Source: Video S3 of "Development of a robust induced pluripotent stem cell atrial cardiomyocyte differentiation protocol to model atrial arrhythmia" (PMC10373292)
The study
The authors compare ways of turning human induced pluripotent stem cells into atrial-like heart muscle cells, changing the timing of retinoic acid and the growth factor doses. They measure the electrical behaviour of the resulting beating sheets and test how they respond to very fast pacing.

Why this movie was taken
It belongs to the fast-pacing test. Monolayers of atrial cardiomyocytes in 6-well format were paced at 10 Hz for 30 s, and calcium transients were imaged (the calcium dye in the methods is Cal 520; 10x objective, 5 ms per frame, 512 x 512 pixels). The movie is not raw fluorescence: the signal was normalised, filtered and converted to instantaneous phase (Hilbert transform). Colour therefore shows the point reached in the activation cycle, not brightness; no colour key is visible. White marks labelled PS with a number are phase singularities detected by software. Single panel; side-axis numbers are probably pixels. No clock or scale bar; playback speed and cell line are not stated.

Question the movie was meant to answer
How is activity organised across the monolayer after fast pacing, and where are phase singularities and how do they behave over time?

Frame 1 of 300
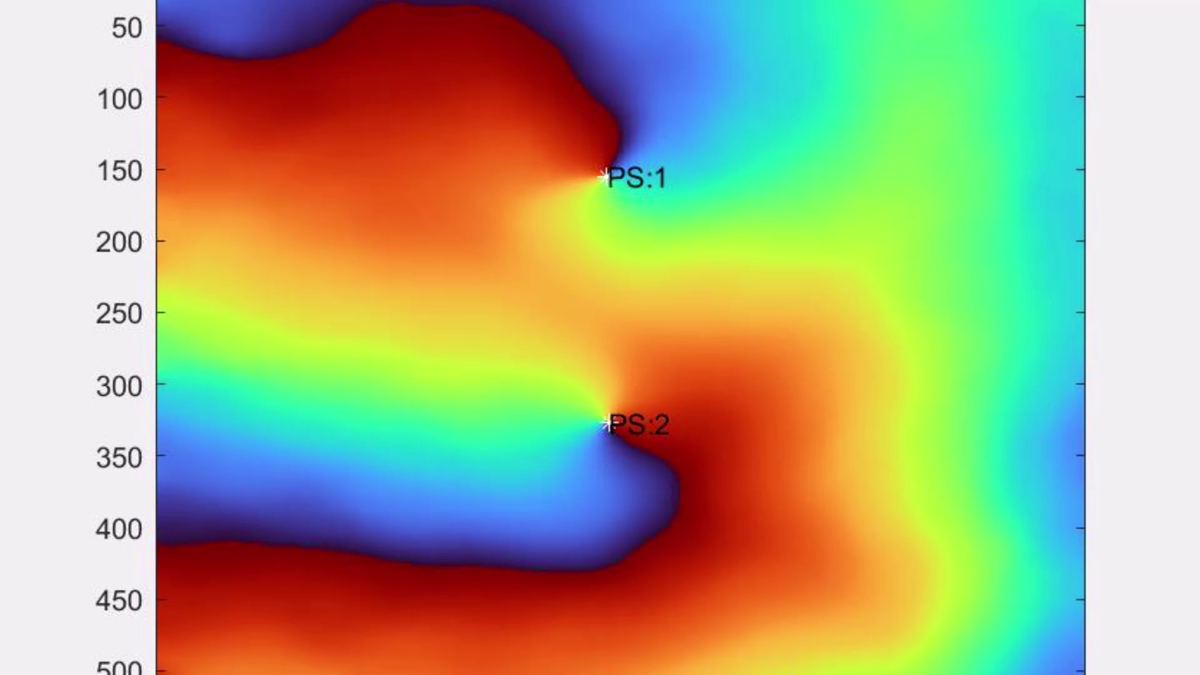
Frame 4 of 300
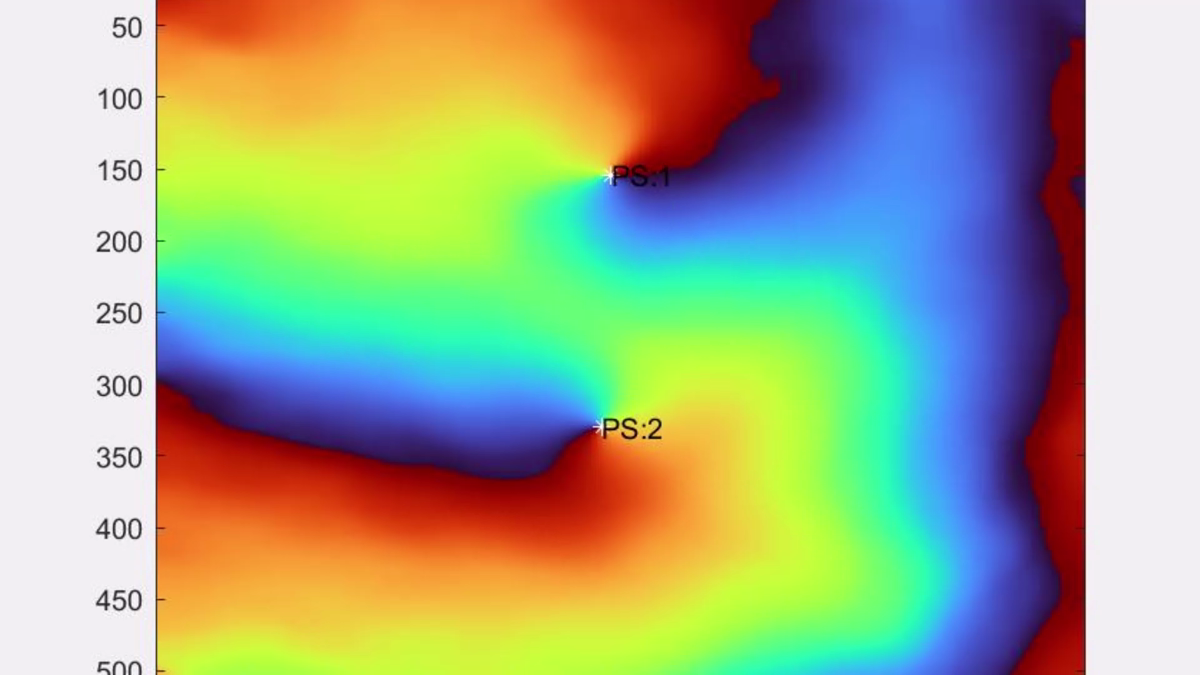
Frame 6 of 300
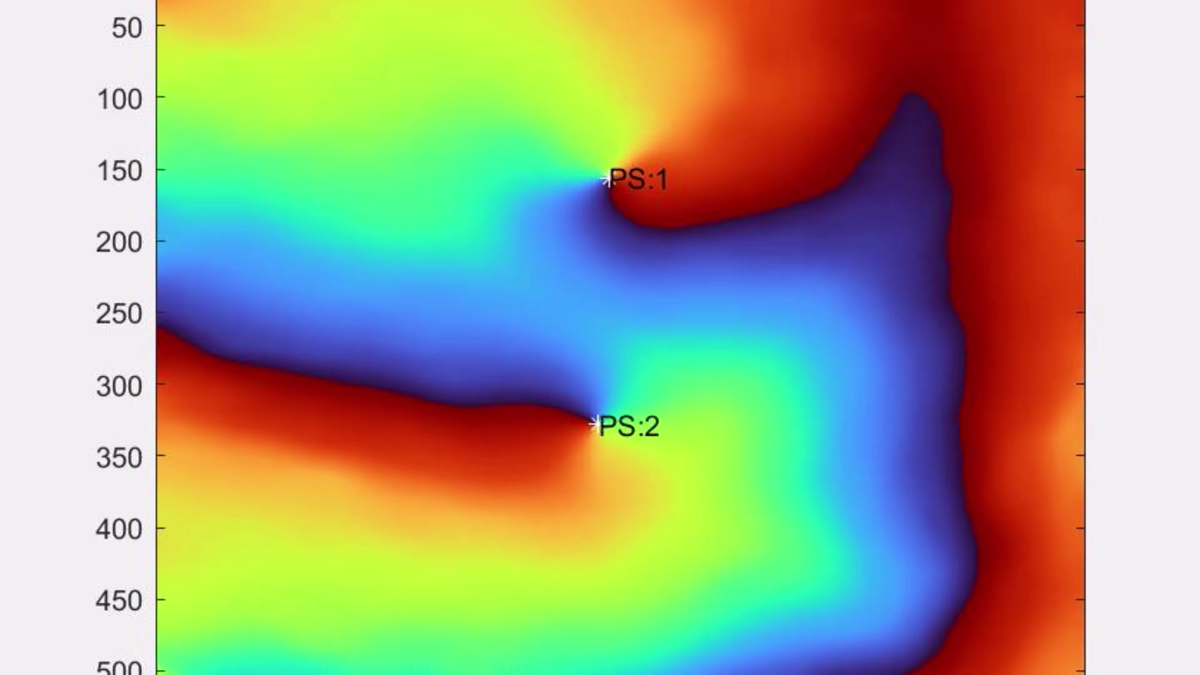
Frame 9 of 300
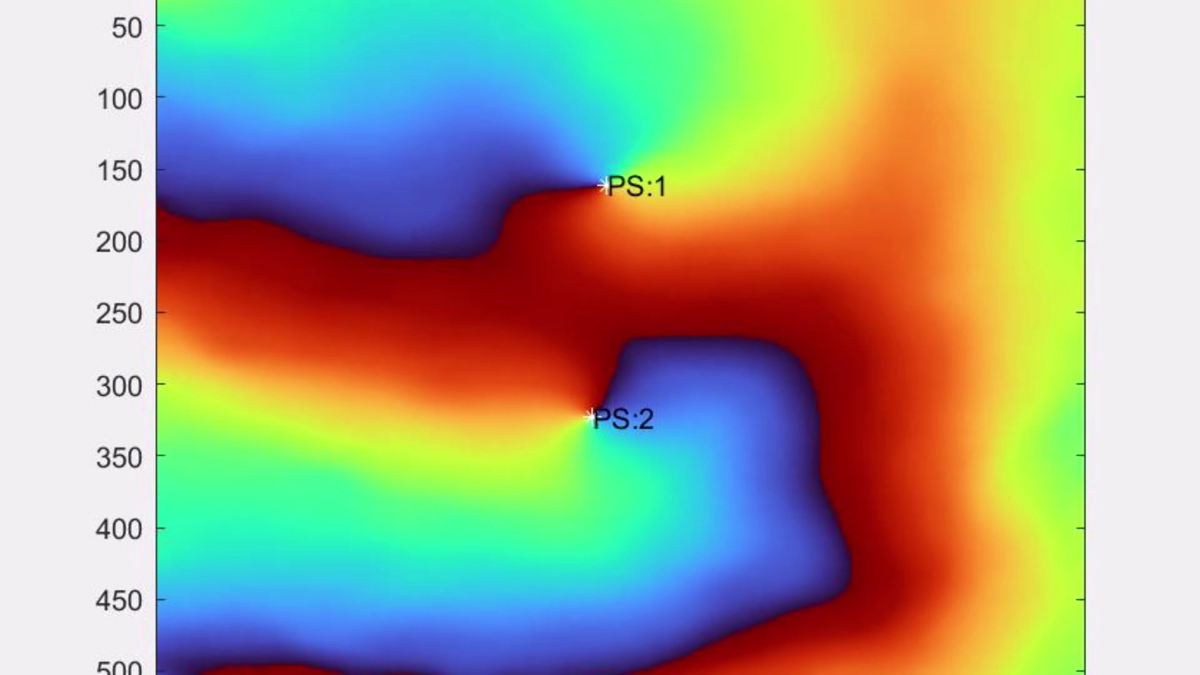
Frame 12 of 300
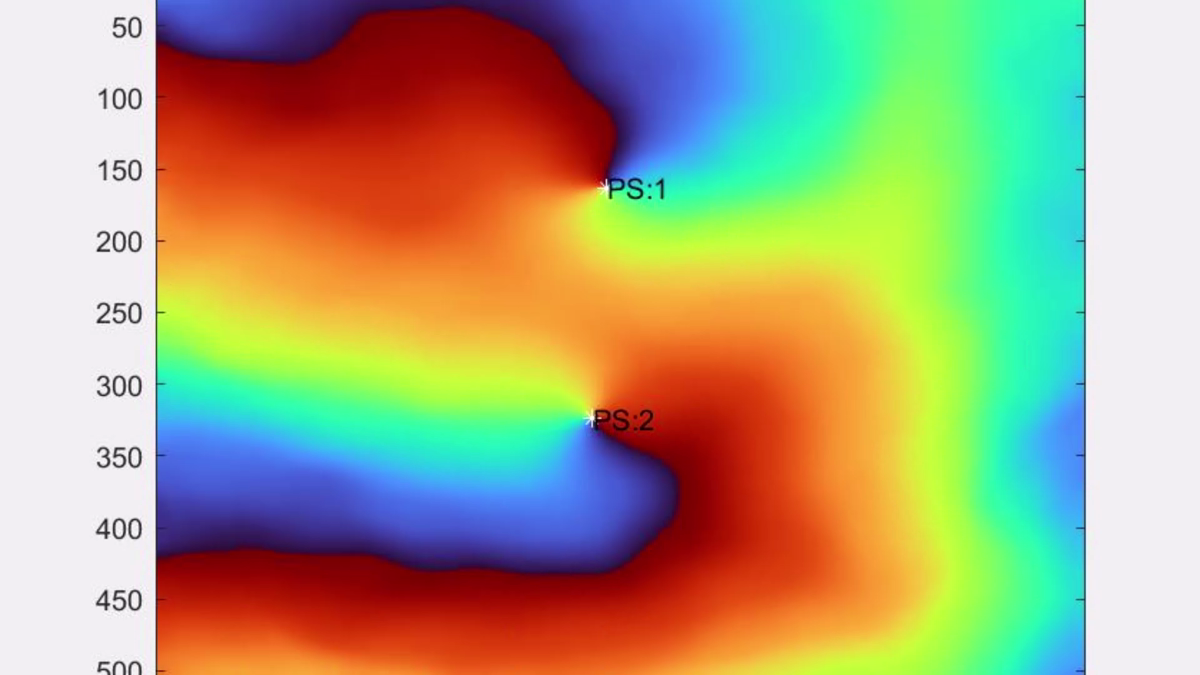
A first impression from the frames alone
PS:2 seems to be closed in on by arriving fronts, while PS:1 sends its arm outward. Seen: around PS:2 the front often forms a concave hook that closes on the core from several sides (frames 9, 12, 43, 77, 109, 154, 231, 274). Followed outward, the hook curls forward in the rotation direction. PS:1's arm trails as it sweeps toward the far margin (frames 1, 26, 67, 146, 188, 223). Established: a rotor driving its surroundings normally has a trailing, outward-moving arm. Inference: PS:2 may be a pivot for waves arriving from outside the field rather than a driver. The two labelled singularities may therefore not be equivalent. Collision geometry alone could also shape the hook, and PS:2's arm does trail at some stages (frames 163, 206, 240).

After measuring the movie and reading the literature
Incoming waves hem in one of two rotors
In one recording of a sheet of lab-grown human atrial heart cells with two spinning waves, one sends waves outward across its neighbourhood, while the other sends waves only a short way before meeting waves from outside the picture; whether it could spin on its own is not known.

What cannot be settled comes first. No core was silenced, the rest of the well was not imaged, and lead-lag timing named no leader. Whether PS2 would survive alone is therefore untested.

What is seen is clear, in one recording. The reader noticed fronts closing in on PS2 while PS1 throws its arm outward. Video S1 is the fluorescence view of the same event, and phase recomputed from it matches the published map; calcium rises fast and falls slowly, so the movie runs forward. On rings around each core, PS1 is outward in every frame from 16 to 38 pixels. PS2 is outward close in and inward in every frame at 32-38 pixels, chiefly from the far-margin side and the side away from PS1. Upstroke times from fluorescence and the published colours give the same mean signs, though frame by frame the colours are less unanimous, and PS1 is slightly inward right at its core. Outflow meets inflow at about 23 pixels for some 18 cycles, then at 26-28 as both cores shift. Waves enter mainly at the right and bottom edges and leave at the top; both cores turn the same way. So 1 of 2 cores is hemmed in, and PS2 does not launch the far-margin wave.

The reader's inference, a pivot rather than a driver, is partly supported. In a generic excitable model, a core driven from its border at its own rate reproduces PS2's pattern. A core driven 10-20% too fast keeps a smaller zone of outflow, and a weakly excitable centre shows inflow at every radius. PS2's outflow thus speaks against a strictly passive pivot (about 12%) but cannot separate a capable core at matched rate (45%) from an overdriven one (35%). An earlier model gave the reversal in only one of four pacing phases, weakly.

The other, complex recording shows the same geometry: 8 of the 12 longest tracks in S4 and 7 of 12 in S2, with exceptions in both. That makes it look like an ordinary result of several wave sources sharing tissue.

The paper counts two stable singularities and shows the hook in Fig. 5B. In the passages read it says nothing about direction, handedness or sources. The nearest paper opened, PMC12149188, already describes passive loops and near-complete rotations in atrial tachycardia. What is left is a measured same-handed example in one human atrial sheet, and a caution that a count of singularities need not be a count of drivers.

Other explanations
1. Capable core overdriven by slightly faster outside waves (the reader's 'not a driver' in its mild form). For: inflow beyond 23 px, 1:1 locking, a small outflow zone survives 10-20% overdrive in the model. Against: the model collar shrinks with overdrive, whereas PS2's is not small and later widens; scales are not matched, so this is weak. About 35%.

2. Strictly passive pivot that cannot sustain rotation at this rate (the reader's strong form). For: inflow, locking. Against: the weak-centre model was inward at all radii; PS2 is outward at r12-16 by three analyses. One model setting only. About 12%.

3. Processing, colour or time-reversal artefact. Against: raw upstroke timing agrees, waveform is forward. Below 3%.

Undecided remainder about 5%. Separate question, source of the outside waves: a larger loop outside the field (winding -2, exit at N, entry at E and S), other rotors, or a focus. Cannot tell.

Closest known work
Nearest opened: PMC12149188 (DGM-TOP, passages). Simulated and clinical atrial tachycardia; describes complete versus near-complete rotation and loops called 'passive or bystander'. Same: two rotations at one rate need not be equal. Differs: anatomical boundaries, counter-rotating pairs. Left as new: ring-by-ring outflow/inflow for a same-handed pair of singularities in one human atrial sheet.
PMC10373292 (opened): the same recording, counts singularities only.
PMC5509676 (opened, passages): rotors in human stem-cell atrial sheets, cycle length 312 ms; no such comparison in the passages read.
PMC6251188 (opened, passages): canine AF; singularities lasting over one turn are called rotors; no ring flux seen.
PMC4850202 (opened, passages): review contrasting stable sources with passive activity.
PMC4762983 (opened, passages): driving paths in one model spiral.
PMC7780813 (opened, no match for rotor, reentr or spiral).
Search results only: PMC8740027 (divergence marks focal drivers), PMC12575307 (paired re-entry in VT), PMC3732196 (multi-armed spirals, neuron model). Full-text search outside open PMC was not possible.

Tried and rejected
Lead-lag of cycle fluctuations: about 13 of 45 region pairs exceeded the surrogate 95% level (0.75) in at least one direction, but best lags were mostly multiples of 3 frames, often near the search limit, and E-W peaked at zero lag; probably shared frame-timing jitter, so no leader can be named.
My earlier claim that inner outflow plus a steady collar favours independence: withdrawn in that form, because overdriven model cores keep some outflow.
First Barkley run, free or E-paced: no collar for either spiral at 1.00 or 0.93 of the free period; wavelength too short relative to spacing.
Scaled run: 3 of 4 pacing phases showed no reversal.
Pooling both S3 cores hides the effect (26-px rings inward in 41% of singularity-frames).
Time reversal rejected. Opposite-handed pair rejected.
Cycle length in ms not determined: 10.9 frames at 5 ms would be about 55 ms, implausibly short, so the playback interval is probably not 5 ms.
First script failed on a missing module.

